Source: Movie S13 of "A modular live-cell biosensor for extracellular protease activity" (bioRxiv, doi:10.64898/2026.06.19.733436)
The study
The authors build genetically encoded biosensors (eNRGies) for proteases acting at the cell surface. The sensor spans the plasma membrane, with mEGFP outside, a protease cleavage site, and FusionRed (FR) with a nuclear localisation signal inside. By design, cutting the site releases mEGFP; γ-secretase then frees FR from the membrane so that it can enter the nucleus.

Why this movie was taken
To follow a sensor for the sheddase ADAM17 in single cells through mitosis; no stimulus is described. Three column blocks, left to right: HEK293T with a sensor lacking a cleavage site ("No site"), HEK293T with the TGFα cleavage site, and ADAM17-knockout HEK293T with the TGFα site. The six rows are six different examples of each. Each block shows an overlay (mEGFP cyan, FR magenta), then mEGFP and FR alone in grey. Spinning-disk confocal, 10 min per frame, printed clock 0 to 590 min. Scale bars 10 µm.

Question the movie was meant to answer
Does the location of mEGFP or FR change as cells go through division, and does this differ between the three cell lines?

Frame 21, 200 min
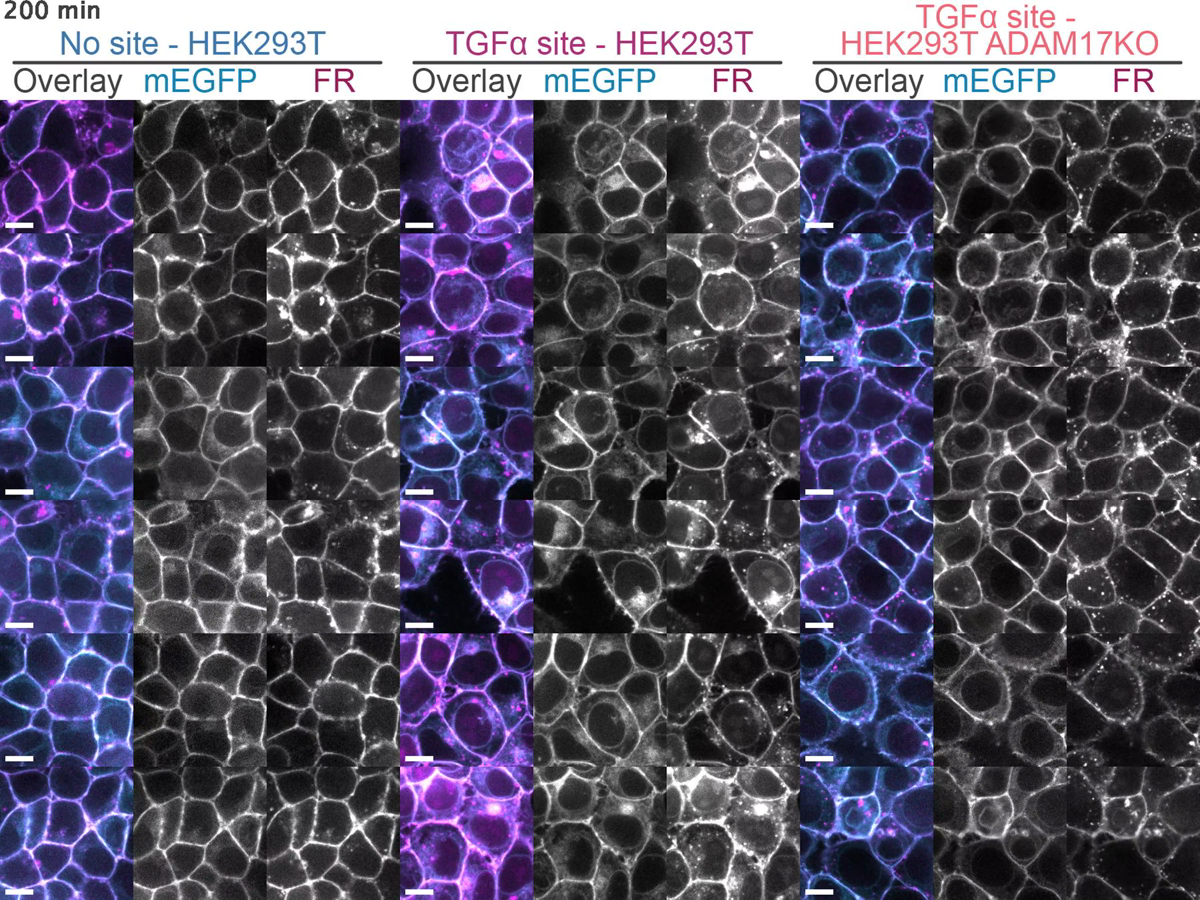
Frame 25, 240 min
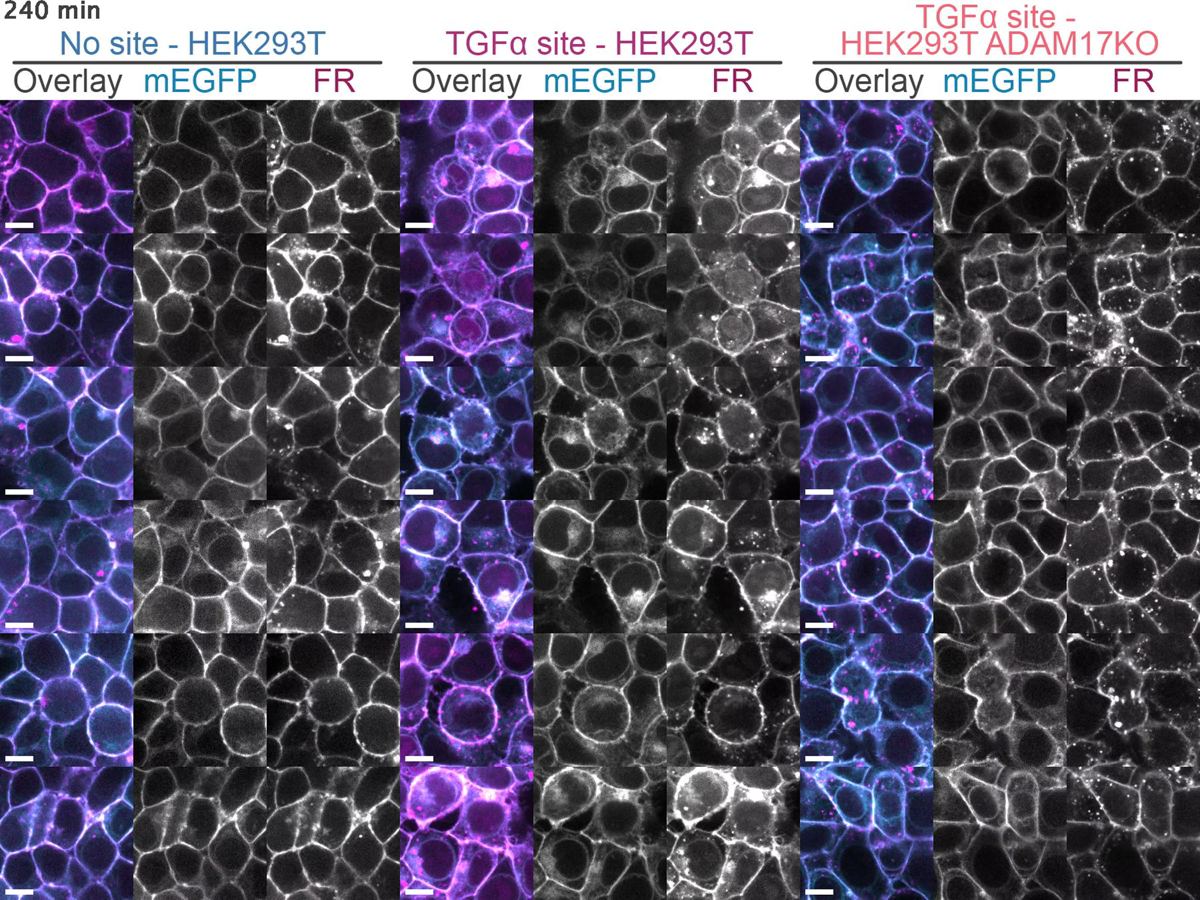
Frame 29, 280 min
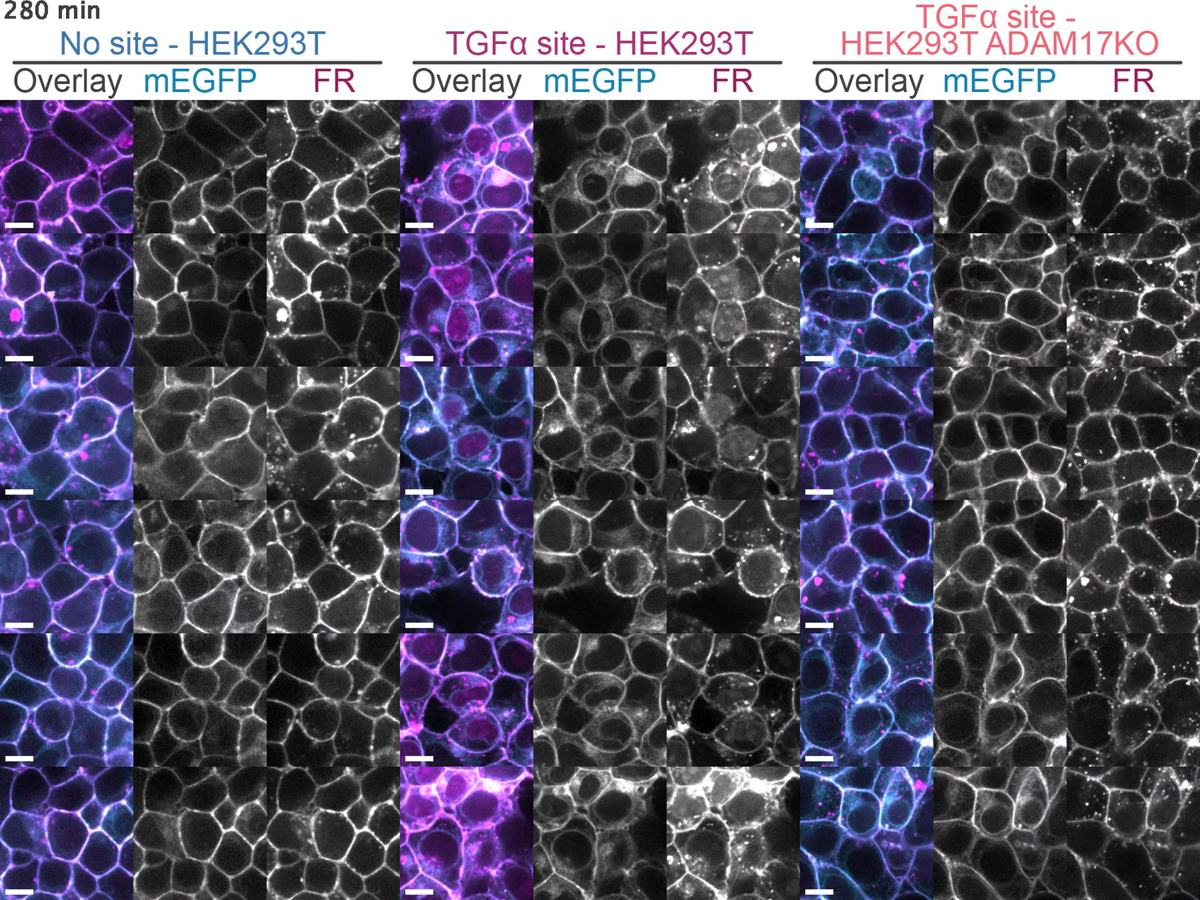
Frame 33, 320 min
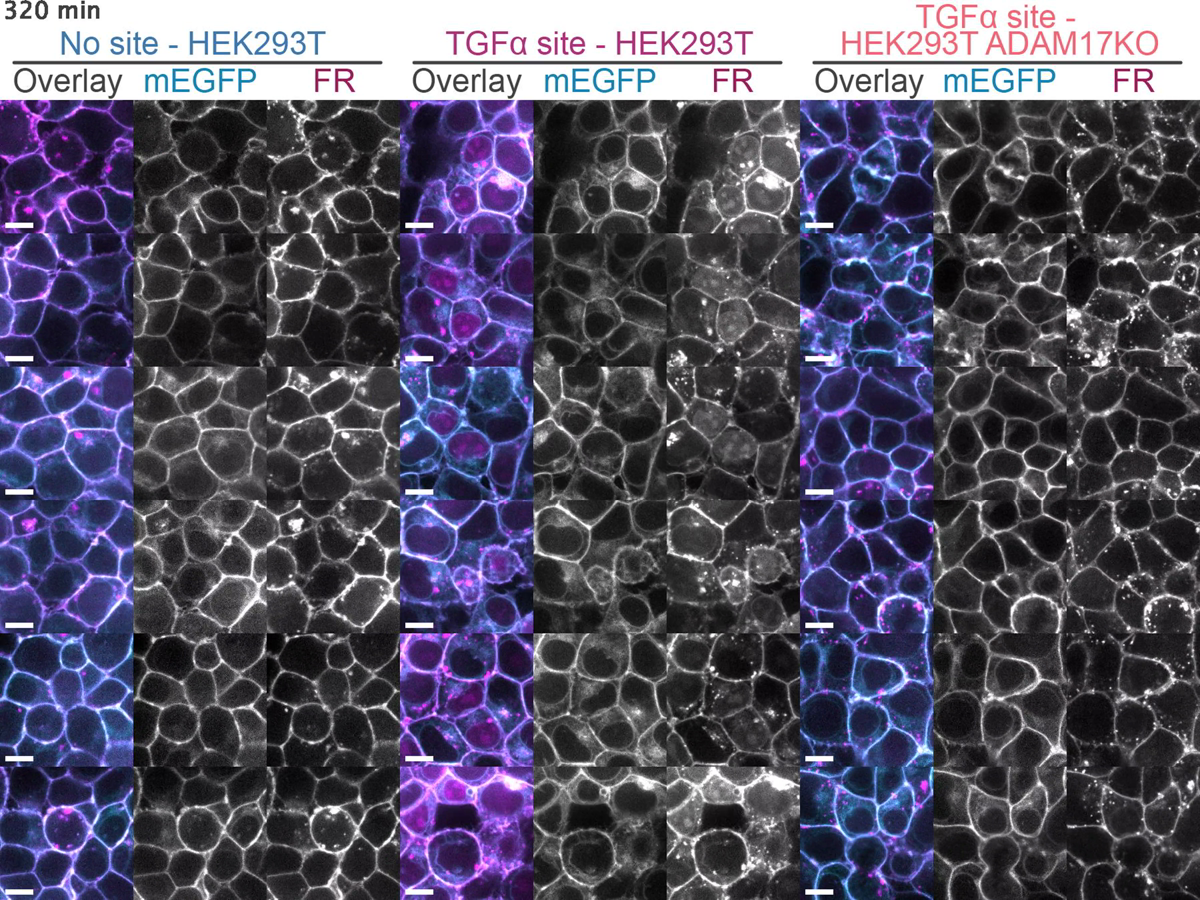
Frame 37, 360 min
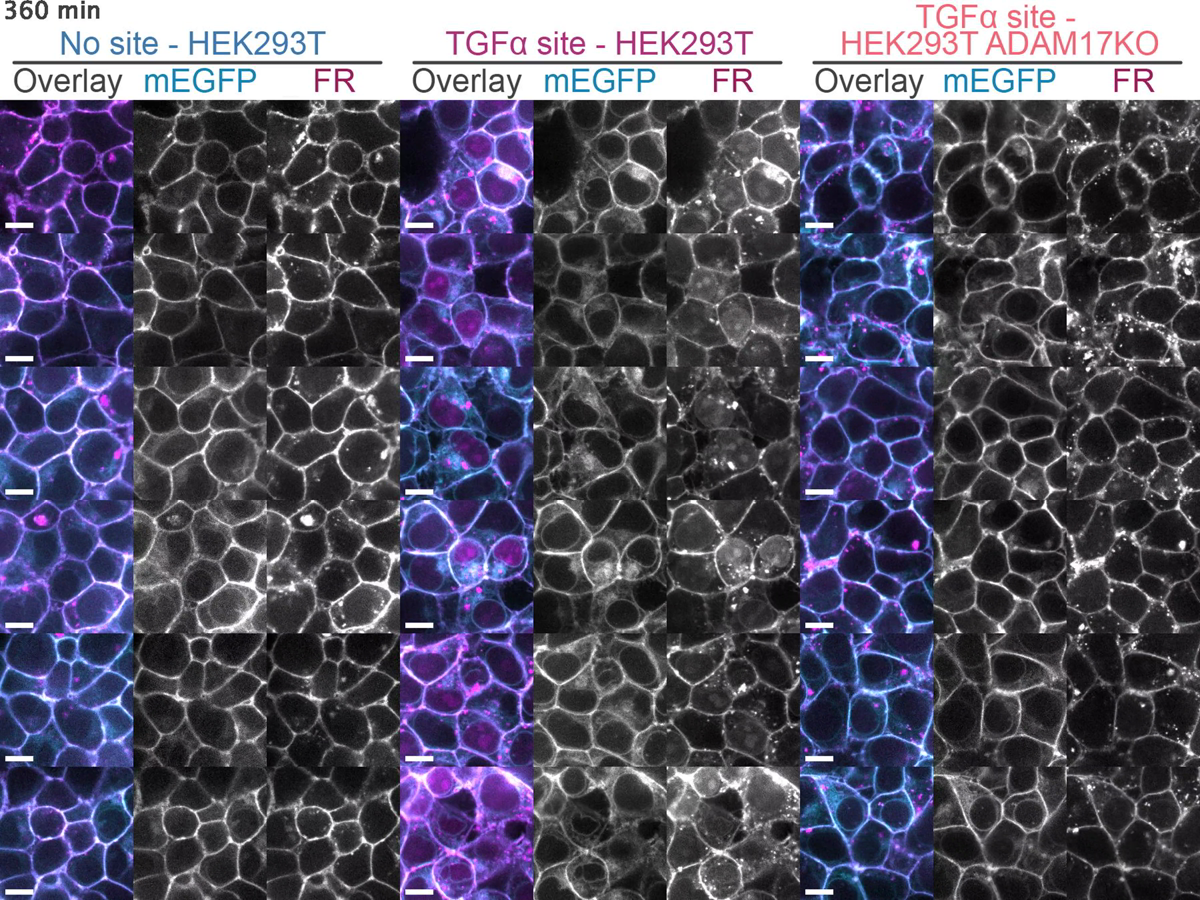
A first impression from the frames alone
FR in round mitotic cells and daughter nuclei is higher than simple mixing of the old nuclear pool predicts. Seen: diffuse FR in the mitotic interior stays near the mother's nuclear level, and daughter nuclei usually become brighter than the mother's nucleus. Control interiors stay mostly dark through many divisions. Established: a nuclear pool released into a whole cell is diluted, and re-import into smaller nuclei concentrates it again. Inference: concentration explains some of the gain, but the undiluted mitotic level suggests new ADAM17-dependent product around division.

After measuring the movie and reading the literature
Dividing cells gain sensor product beyond simple remixing
In all six example cells carrying a working ADAM17 sensor, the released red signal was brighter in the daughter nuclei than in the mother, whereas in the three cells found that held only old, previously released signal it dimmed around division and did not recover.

A nuclear pool of free FR should spread and dim when the nuclear envelope breaks down, then be gathered by the daughter nuclei. The first reader saw less dimming and more recovery than this predicts. The decisive test, free FR-NLS or NLS-BFP followed through division in the same line with whole-volume sums, cannot be run on this movie. What follows is the nearest substitute.

The recovery is real: daughter nuclei were brighter than the mother's nucleus in 6 of 6 wild-type examples, by 1.22 to 1.70 times. mEGFP at the same spots was back at the mother's level in five of six, so the gain is free FR. The missing dimming is less secure. The raw metaphase interior stayed near the mother's level in 4 of 6 cells and dipped in two. After removing membrane-scaled mEGFP it was diluted in 6 of 6. That correction overshoots, so the true value lies between.

No corrected FR appeared in daughters of the 5 knockout and 4 no-site cells measured, although raw FR rose in three of these nine along with mEGFP. These controls have almost no pool to dilute, so they cannot exclude re-concentration. Movie S7 can: TEV-site cells were loaded with nuclear FR and the protease washed out. In the three cells followed (two clear divisions, one less certain), FR fell to 0.52-0.65 at metaphase and 0.37-0.67 in daughters. From metaphase to daughter the change was 0.71-1.02, against 1.33-2.31 in wild-type TGFα cells. It is another line, with a decaying pool and mostly earlier readings. Decay correction with the published half-life brings one cell to about 1.0, still under the lowest wild-type ratio.

The best explanation is new ADAM17-dependent product around division, about 80%. Seen: the gain, its absence in nine controls, and its absence in three old-pool cells. Untested: whether activity rises, loss slows, or γ-secretase releases stored stubs, and when this starts.

The conclusion is the source paper's own. Fig. 6 and the text report a mitosis-linked ADAM17 pulse, 1.29 times in wild type against 1.08 and 1.05 in controls. The paper omits the frames around division, and no dilution control was found in the text searched. What is left as new is a three-cell check that agrees with the published claim, and a weak hint that timing differs between cells. NLS-BFP, already in the segmentation lines, could settle the null.

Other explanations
(a) Mixing and re-import into smaller nuclei, no new product: about 8%. For: knockout and no-site cells have almost no free pool, so cannot test it; corrected metaphase levels do show dilution in 6 of 6. Against: 0 of 3 S7 cells show the boost.
(b) ER or membrane signal brought in by rounding: about 3% for daughter nuclei; a real contributor to the raw metaphase and first two-cell levels.
(c) Unchanged ADAM17 activity with slower FR loss, or mitotic release of already-clipped stubs: about 8%. Not separated by any control here.
(d) FR maturation or general brightening: about 1%; it should appear in controls.

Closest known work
Nearest: the source preprint 10.64898/2026.06.19.733436, opened. Same phenomenon and same conclusion in far more cells. Left as new: only a small old-pool check from Movie S7 (3 cells) and a look at the omitted mitotic window. It cites two earlier studies (refs 64, 65) on ADAM17 and mitosis; these were not identified or opened. PMC4866515, opened and searched for mitosis words only: phosphatidylserine exposure is required for ADAM17 shedding; no relevant division passage came up. PMC5656746, opening only in search: iRhom2 phosphorylation controls stimulated shedding. Searches showed no other live report of mitotic shedding, within openly licensed papers.

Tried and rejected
A geometric mixing bound was dropped: ER-free cytosol could not be sampled in rows 1 and 6, and nuclear height is unknown. Membrane-scaled mEGFP subtraction over-corrects where ER lies in the section; its result is nevertheless reported because it goes against the undiluted-interior claim. First metaphase discs sat on the chromosome zone and exaggerated the dip in row 5. Small discs on nucleoli inflated the S7 mothers, so larger discs and the 35th percentile were used.

